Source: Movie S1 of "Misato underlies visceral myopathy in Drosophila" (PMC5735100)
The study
The authors lower or raise expression of the gene misato (mst) in the muscles of Drosophila and test what the gene does in the adult intestine, whose outer surface carries circular and longitudinal visceral muscle.

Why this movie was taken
It compares living intestines dissected from adult flies of three genotypes, lying side by side in one field, as labelled in the frames. Left: Mef2>+ (control, driver alone). Middle: Mef2>mst RNAi (mst knocked down). Right: Mef2>mst (mst overexpressed). mef2-GAL4 is a pan-muscular driver. The view appears to be plain transmitted light, with no fluorescent marker. In the paper's gut contraction assay, 5-day-old flies are dissected in PBS without fixative and contractions are counted by eye over one minute; the paper does not say whether the movie was made in exactly this way. The frame interval, playback speed, total duration and scale are not given.

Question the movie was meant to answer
Does the level of mst in muscle affect the movements of the intestine, and if so how do the three genotypes differ?

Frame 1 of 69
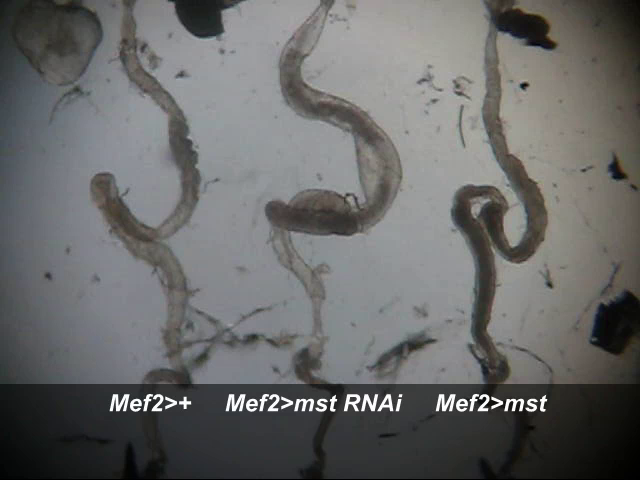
Three living fly intestines lie side by side, each an epithelial tube wrapped in visceral muscle. In the fly gut generally, circular fibres narrow the tube and longitudinal fibres shorten and bend it. Together they mix and propel the contents, and these contractions can continue after dissection, tuned in the intact animal by nerves and gut peptides. Because mef2-GAL4 acts in muscle, the experiment asks whether lowering or raising mst there changes this motility. The epithelium is not the direct target, though weak muscle could alter it secondarily.

A still frame cannot show contraction, but the resting shapes already differ. The control gut is a fairly slender tube, with a puckered outline along one stretch that could reflect local muscle shortening. The mst RNAi gut is much wider along its upper and middle portions, where a thin, translucent wall bulges away from darker material inside. This would fit circular muscle too weak to hold the tube's calibre, but swelling in the saline, retained contents or dissection damage could also produce it. The mst-overexpressing gut keeps a narrow, more even calibre, much like the control, although it is folded into a tight loop and looks denser. With one gut per genotype, these are clues, and the coming movements are the test.

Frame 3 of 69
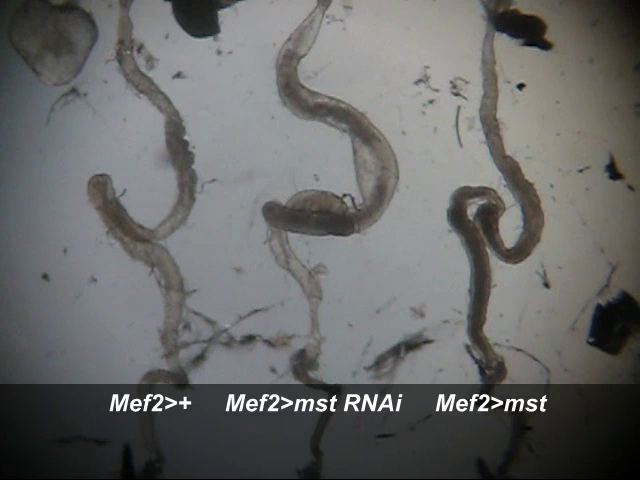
The mst-overexpressing gut is already bending very slightly, but none of the three guts makes a clear contraction over this short interval. Its straight limb leans toward the RNAi gut by less than a tenth of its own width beyond the drift of the debris, while its calibre and the tight loop hardly change. Longitudinal muscle shortening along one side could do this, but so could a slack tube settling in the saline.

The control tube keeps its bends and its puckered stretch, and the mst RNAi gut its wide, bulging wall; both shift only along with the surrounding debris. The persistent puckers suggest that, if they reflect muscle shortening, it is sustained tone rather than a rapidly passing wave, although fixed folds would look the same.

Visceral muscle generally contracts intermittently, and the frame interval is unknown, so this quiet moment could simply fall between contractions. It does not yet separate the genotypes, and the RNAi gut's stillness cannot be read as weakness while the control is equally still.

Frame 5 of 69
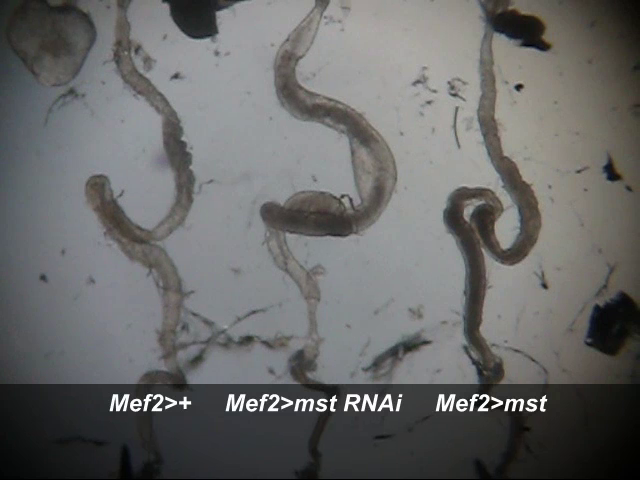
The mst-overexpressing gut continues its weak bending, while the control and mst RNAi guts stay quiet. Its folded loop and the straight limb below it shift sideways clearly more than the drifting debris, in the same direction as before, while the limb's lower end roughly follows the drift. The limb's middle gains about a seventh of its own width. It keeps its calibre and the loop stays folded, so circular muscle is not visibly constricting the tube. A small shortening of longitudinal fibres along one side could bow a limb held at its lower end, but slack tube settling passively in the saline would look much the same. A return swing would favour muscle.

The control moves with the preparation and keeps its puckers. The RNAi gut does likewise, its bulging wall neither tightening nor expanding. That persistence fits a stable distension, but it does not show that the muscle cannot contract. Any difference between genotypes is still only a hint.

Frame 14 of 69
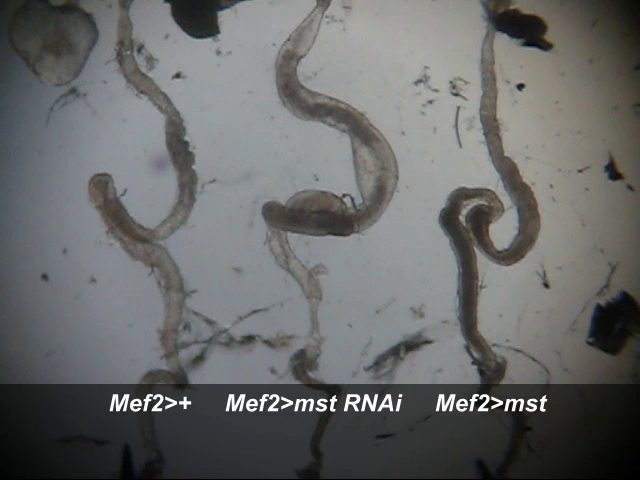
The mst-overexpressing gut keeps bending slowly in the same direction. Its straight limb and the adjoining side of the loop bow further toward the RNAi gut, by about two fifths of the limb's width and against the slight drift of the debris, while the lower end stays nearly with the preparation and the far side of the loop hardly moves. So the tube is changing shape, not just being carried along. The bend pauses partway through the interval and then resumes, with no quick stroke and no real return swing, and the limb does not narrow.

A brief, phasic contraction is therefore a poor fit. Slow, sustained shortening of longitudinal muscle along one side could produce the bow, but so could a folded tube relaxing elastically or settling in the saline. Without the frame interval, "slow" is only relative to this movie.

The control shows no clear contraction and keeps its puckers, though its doubled-back bend shifts by about a twentieth of the gut's width relative to nearby debris; this could be passive swaying. The RNAi gut's bulge holds its width and place. Only the overexpressing gut visibly deforms, which is suggestive but not yet evidence of stronger motility.

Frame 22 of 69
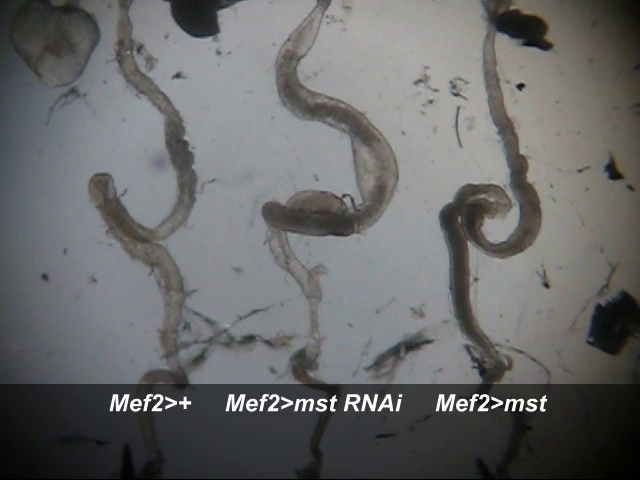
The mst-overexpressing gut now makes the first convincing muscle contraction of the movie. The descending tube above the loop, which had been still, swings away from the RNAi gut by more than half its own width over the last few frames. At the same time it narrows just before the loop, by roughly a fifth, leaving a small bead of wider gut above. That bead lies between two shallow grooves that were already there, and the lower groove deepens, so the constriction builds locally. Circular fibres tightening there are the likely cause, since passive settling would not be expected to pinch the tube.

Over the same frames the curve of the loop starts to draw up toward the neck, the folded part swings toward the descending tube, and the straight limb bows further toward the RNAi gut. Longitudinal shortening probably contributes, though one pulling segment could drag the rest. This makes muscle a likelier source of the earlier slow bending, without excluding settling.

The control keeps its puckers and the RNAi gut its bulge, neither clearly contracting. One contraction in one gut suggests stronger activity with extra mst, but not yet a difference in frequency.

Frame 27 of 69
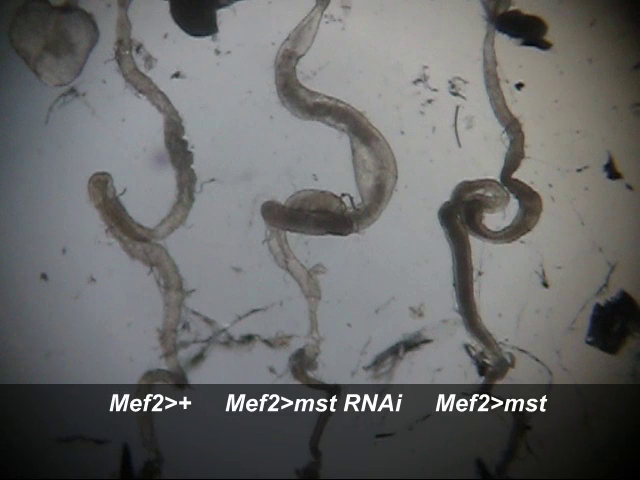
The mst-overexpressing gut's contraction strengthens and spreads rather than relaxing. The neck above the loop tightens to little more than half its earlier calibre, and the bead of wider gut above it smooths into a darker, tapering segment, so circular fibres are probably now squeezing a longer stretch. Contents may be pushed out of it, though none can be followed.

At the same time the tube kinks sharply at the neck, and the loop's curve is drawn steadily up toward it by more than half a gut width, closing the loop's open space. A ring-like squeeze alone would not lift the loop this way, so longitudinal fibres are probably shortening too, perhaps unevenly around the wall. The kink may exaggerate the narrowing in this flat view. The straight limb stops bowing and swings back away from the RNAi gut while keeping its calibre. This return swing fits muscle pulling on the tube better than one-way settling, although the rising loop may simply drag the limb with it.

The control and RNAi guts, puckers and bulge included, show no clear contraction. This is one sustained contraction in one gut, with no relaxation yet, so it cannot give a contraction rate.

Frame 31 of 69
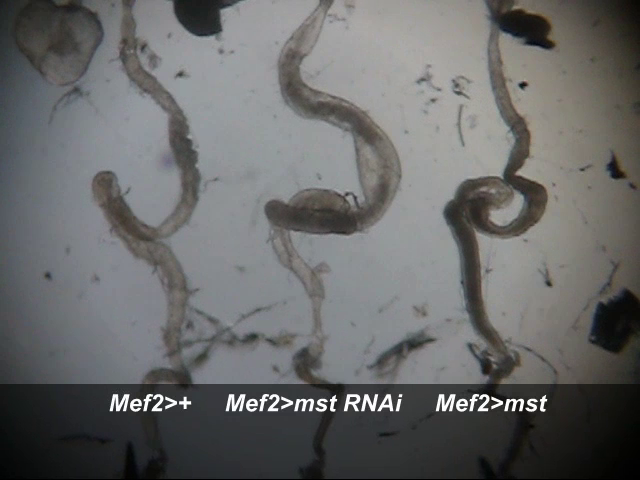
The mst-overexpressing gut holds its contraction and deepens the bend, still without relaxing. The neck stays pinched while the kink there sharpens, so the tube just below it now leaves almost sideways before turning down around the loop. The bottom of the loop creeps further up toward the neck, and its outer side changes from a smooth curve to an angular shoulder. These changes accumulate in one direction, beyond the jitter of the whole preparation, and they slow toward the end of the interval.

Circular fibres are probably holding the squeeze while longitudinal fibres keep shortening along the loop. The loop's lower stretch also looks slightly slimmer, which could mean the constriction is spreading downstream, but tilting of the tube could produce this too. The straight limb keeps swinging back away from the RNAi gut, by about a fifth of its width, without narrowing. It is probably pulled along as the loop rises, so the squeeze itself remains regional.

The control keeps its calibre and puckers, and the RNAi gut its bulge, neither contracting visibly. The contrast now rests on one prolonged contraction, not on repeated ones.

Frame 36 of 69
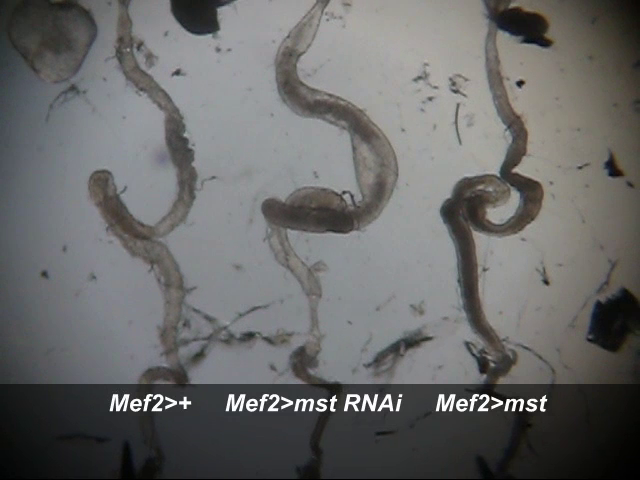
The mst-overexpressing gut now holds its contraction at a plateau, neither building it further nor letting go. The neck above the loop stays pinched and the kink below it keeps its angular shoulder. The bottom of the loop no longer climbs measurably beyond the drift of the whole preparation, and the straight limb keeps its bow and calibre.

Circular fibres at the neck are probably still under tension, with longitudinal fibres no longer shortening appreciably. Holding a shape does not by itself prove active force, however, because a kinked tube could stay folded after its muscle had begun to relax. Reopening of the neck or descent of the loop would reveal relaxation.

The control and mst RNAi guts only move with the preparation, keeping their puckers and bulge. This pause therefore adds no second contraction to compare, and leaves the genotype contrast resting on the same single event.

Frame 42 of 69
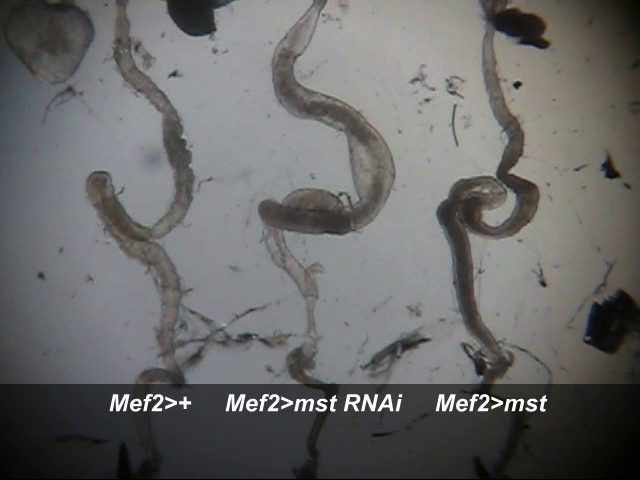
The mst-overexpressing gut stays contracted, with no clear sign of relaxing or starting a second contraction. Its neck above the loop remains pinched, the kink keeps its angular shoulder, and the bottom of the loop and the bow of the straight limb change by only a few percent of the gut's width once the shared drift is allowed for.

This longer hold fits tonic circular-muscle tension better than a brief peristaltic squeeze passing along the tube, since the narrowing has not travelled on to a new segment. A mechanically locked kink could still be preserving some of the shape after the muscle force has fallen.

The mst RNAi gut only drifts with the preparation, retaining its bulge. The control keeps its calibre and puckers, but its upper stretch sways by less than a tenth of its width relative to nearby debris. That is too small, and too easily produced by moving saline, to count as a contraction, so this interval gives no firm evidence that knockdown reduces motility. The only substantial contrast is still the overexpressing gut's single prolonged contraction.

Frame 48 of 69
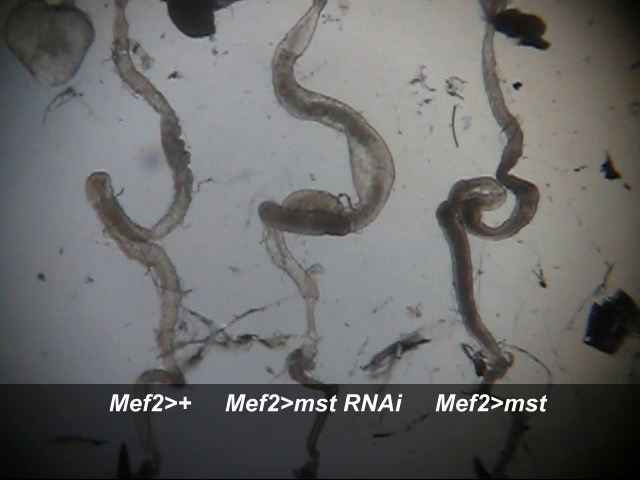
None of the three guts starts or ends a contraction over this interval. The mst-overexpressing gut remains in its contracted posture: the neck above the loop has not reopened, the kink keeps its shoulder, and the loop moves down only about as far as the surrounding debris. The segment above the neck looks slightly smoother, but its calibre does not clearly change, so this is not evidence of relaxation or of the squeeze moving upstream.

The control's puckered stretch stays dark and crenated, with only slight changes in its teeth that do not build into a narrowing or a travelling wave. If the puckers reflect muscle tone, that tone is steady. The mst RNAi gut also keeps its bulge and width.

The long hold increasingly suggests either sustained muscle tension or a fold that is mechanically stuck in the overexpressing gut, and stillness alone cannot separate them. It adds no new evidence on contraction frequency in any genotype.

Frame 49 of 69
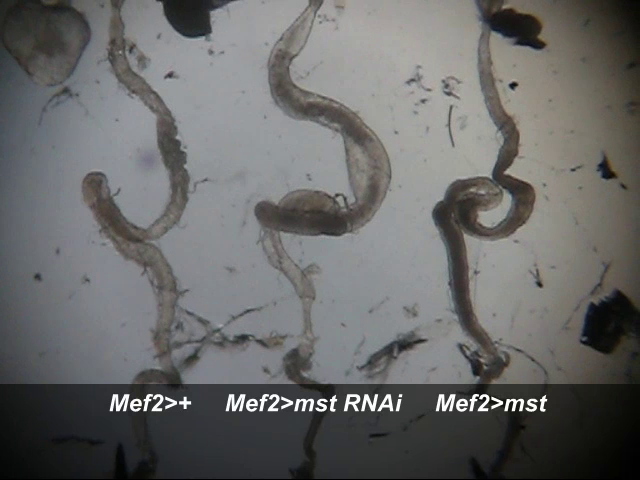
None of the three guts contracts over this single-frame step. All three tubes jump sideways together with the loose debris and by about the same amount, so the whole preparation or the camera moved rather than any muscle shortening. Once that shared shift is allowed for, the mst-overexpressing gut keeps its pinched neck, angular shoulder and loop height. Its circular fibres have therefore not visibly let go, although a mechanically held kink would look the same.

The control keeps its puckered stretch and the mst RNAi gut its wide, bulging wall. The uniform jump is a caution for reading this movie: only changes in a gut's own shape count as motility, and by that measure this step adds nothing to the genotype comparison.

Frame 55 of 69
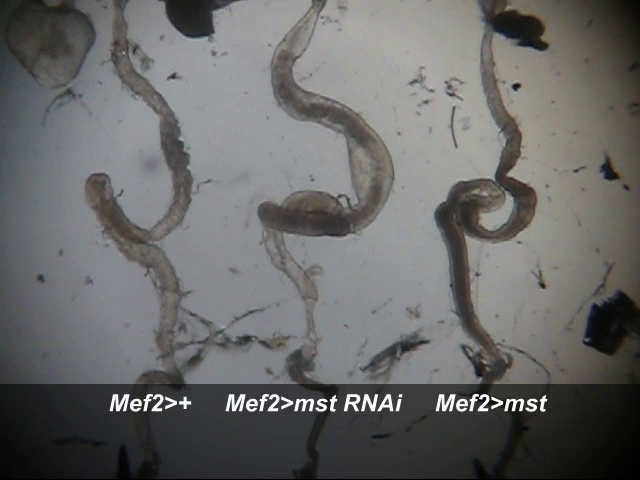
The mst-overexpressing gut may be starting to ease, very slowly, while no gut starts a new contraction. The neck above the loop remains pinched and the kink keeps its shoulder. Once the shared movement is removed, though, the bottom of the loop has sunk slightly, by less than a tenth of the gut's width and a small fraction of its earlier climb. The straight limb also bows a little further toward the RNAi gut. Both changes build steadily in one direction, unlike the jitter of the preparation.

All three tubes rock sideways repeatedly, but the loose debris rocks with them, so this is not rhythmic visceral muscle activity. The control's puckers and the mst RNAi gut's bulge keep their form through it.

Longitudinal fibres along the loop could be losing tension while circular fibres still hold the neck, or a stuck fold could be sagging in the saline. The genotype contrast still rests on one long contraction with extra mst, and the nearly quiet control leaves any effect of knockdown on motility unresolved.

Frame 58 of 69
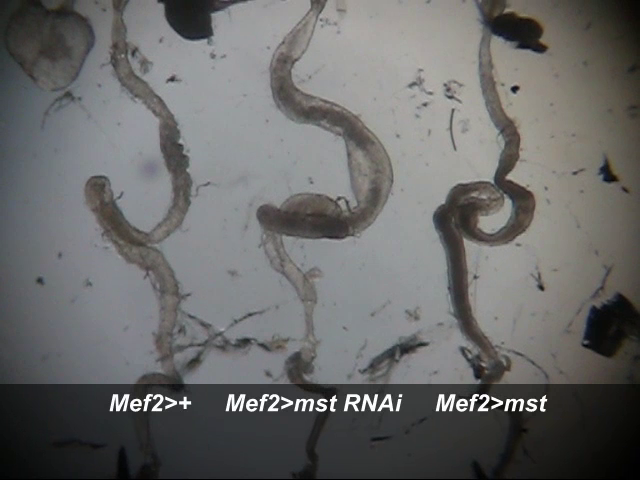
The mst-overexpressing gut goes on sagging almost imperceptibly, and none of the three guts visibly contracts over this short interval. The tubes and the loose debris slip together, so most of the displacement comes from the preparation or camera. With that shift allowed for, the bottom of the loop is marginally lower and the straight limb marginally more bowed toward the RNAi gut, each by only a few percent of the gut's width. These continue the earlier trend, while the neck stays pinched and the kink keeps its angular shoulder.

Circular fibres at the neck may still be holding tension, but a stuck fold would look the same. The absence of a new pinch elsewhere along this gut also means that extra mst has not produced repeated contractions or a travelling wave in the movie so far.

The control keeps its puckers and the mst RNAi gut its bulge, so the comparison between genotypes is unchanged.

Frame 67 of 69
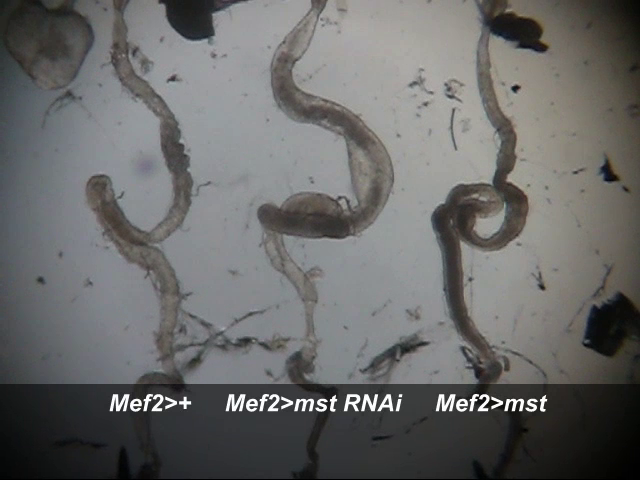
The mst-overexpressing gut now lets go of its long contraction more clearly. The loop's bottom sinks away from the neck faster than before, recovering about a fifth of its earlier climb in this interval. Its angular outer shoulder draws inward and rounds off, and the tube leaves the neck more steeply downward instead of almost sideways. Nearby debris does not move this way, so the gut itself is unbending. The neck stays narrow, at most slightly wider, so the release is partial.

Longitudinal fibres around the kink are probably relaxing and letting the loop lengthen, while circular fibres at the neck still hold some tension. Elastic recoil or settling in the saline could assist. This reversal weakens the idea of a permanently stuck fold and favours a slow contraction followed by partial relaxation, although active shortening elsewhere could also pull the kink open.

The straight limb bows further toward the RNAi gut, by about a quarter of its width, and the descending tube above the neck swings part of the way back. The control and RNAi guts show no clear contraction, so the clear activity remains confined to the gut with extra mst.

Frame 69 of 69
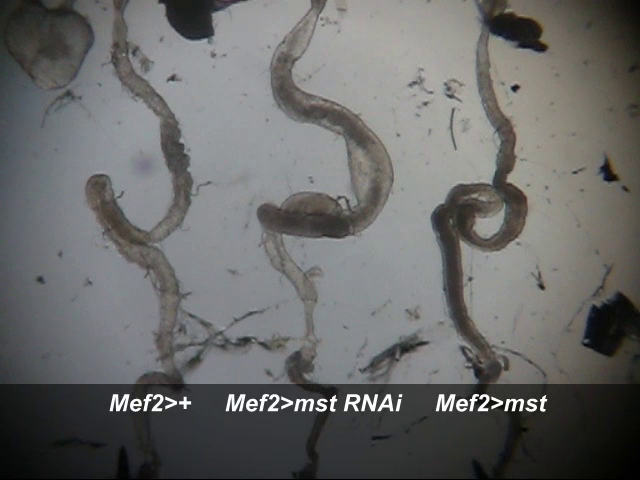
The mst-overexpressing gut is still slowly releasing as the movie ends, and none of the three guts visibly contracts. The bottom of the loop sinks a little further, about as fast as before, although the change over these last frames is only a few percent of the gut's width. The neck above it is still narrow. Some circular-muscle tension probably remains there, although a residual fold could also keep it narrow. The control keeps its puckers and the mst RNAi gut its bulge.

The movie therefore ends with one slow contraction and partial release, seen only in the gut with extra mst. That fits the idea that raising mst in muscle increases intestinal movement, but one event in one gut cannot establish a rate. Knockdown cannot be ranked below the control by motility. The control swayed and its bend crept slightly where the RNAi gut did not, but neither contracted and such small movements may be passive. The RNAi gut's wide calibre hints at weak circular tone, but it was there from the start and could have other causes. Counts from many guts over a known time would be needed.

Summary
The fly gut is an epithelial tube moved by visceral muscle: circular fibres generally narrow it and longitudinal fibres shorten and bend it. mef2-GAL4 alters mst in muscle. Times are frame numbers, because the interval is unknown.

The mst-overexpressing gut bent slowly from the first frames, possibly through longitudinal shortening, although passive settling was not excluded. From frame 18 its descending tube swung aside, and by frame 22 it was narrowing above the loop, probably through circular contraction. The pinch was tight by about frame 25, and the loop rose and kinked until about frame 31, which suggests longitudinal fibres joined in. The straight limb, which had been bowing toward the RNAi gut, swung back over frames 23 to 31. The posture held until about frame 48, then eased: slowly at first, faster after frame 58, and still at frame 69. By then the loop had lost about two fifths of its climb and the kink had rounded, while the neck stayed narrow, so release was partial.

The control kept its slender, puckered tube and the mst RNAi gut its wide, bulging wall. Neither visibly contracted. The RNAi gut moved only with the preparation. The control also swayed by less than a tenth of its width, and its doubled-back bend crept by about a sixth of its width over the movie, perhaps passively.

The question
The movie answers this partly. Raised mst goes with more intestinal movement: only the overexpressing gut changed shape substantially, pinching and folding between frames 18 and 31 and partly releasing between frames 49 and 69. Frames 1, 22, 31 and 69 show this best.

It does not show that knockdown reduces motility. The RNAi gut was the stillest, but the control did not contract either, and its slight movements could come from the saline. The RNAi gut's wide calibre, present from frame 1, could reflect weak muscle, but also retained contents, swelling or dissection damage. One gut per genotype, one slow contraction and no time scale cannot establish a contraction rate or show that mst level caused the difference.

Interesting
1. The overexpressing gut's contraction was held, and the pinch did not travel visibly. Fly gut peristalsis has been described as a travelling wave of circular contraction with longitudinal relaxation that lengthens the gut [PMC6138423]; a held pinch with a rising loop does not look like that. Extra mst might prolong contraction or slow relaxation, rather than only make contractions more frequent. Confidence is low, since a kink could hold the shape. Timed imaging of many guts, with muscle calcium reporters, would separate force from folding.

2. The mst RNAi gut was wide and thin-walled along its upper and middle portions. Weak circular tone might let the tube distend. The width is clear, its cause uncertain. Calibre could be measured in many guts, fed and starved, before and after saline, with phalloidin staining of muscle fibres and muscle-specific mst rescue.

3. The control kept one crenated stretch throughout. It could be sustained local muscle tone, or simply fixed folds or a normal regional feature. Confidence is low. Calcium-free saline should smooth it if muscle tone maintains it; mapping gut regions across genotypes would show whether it is normal anatomy.

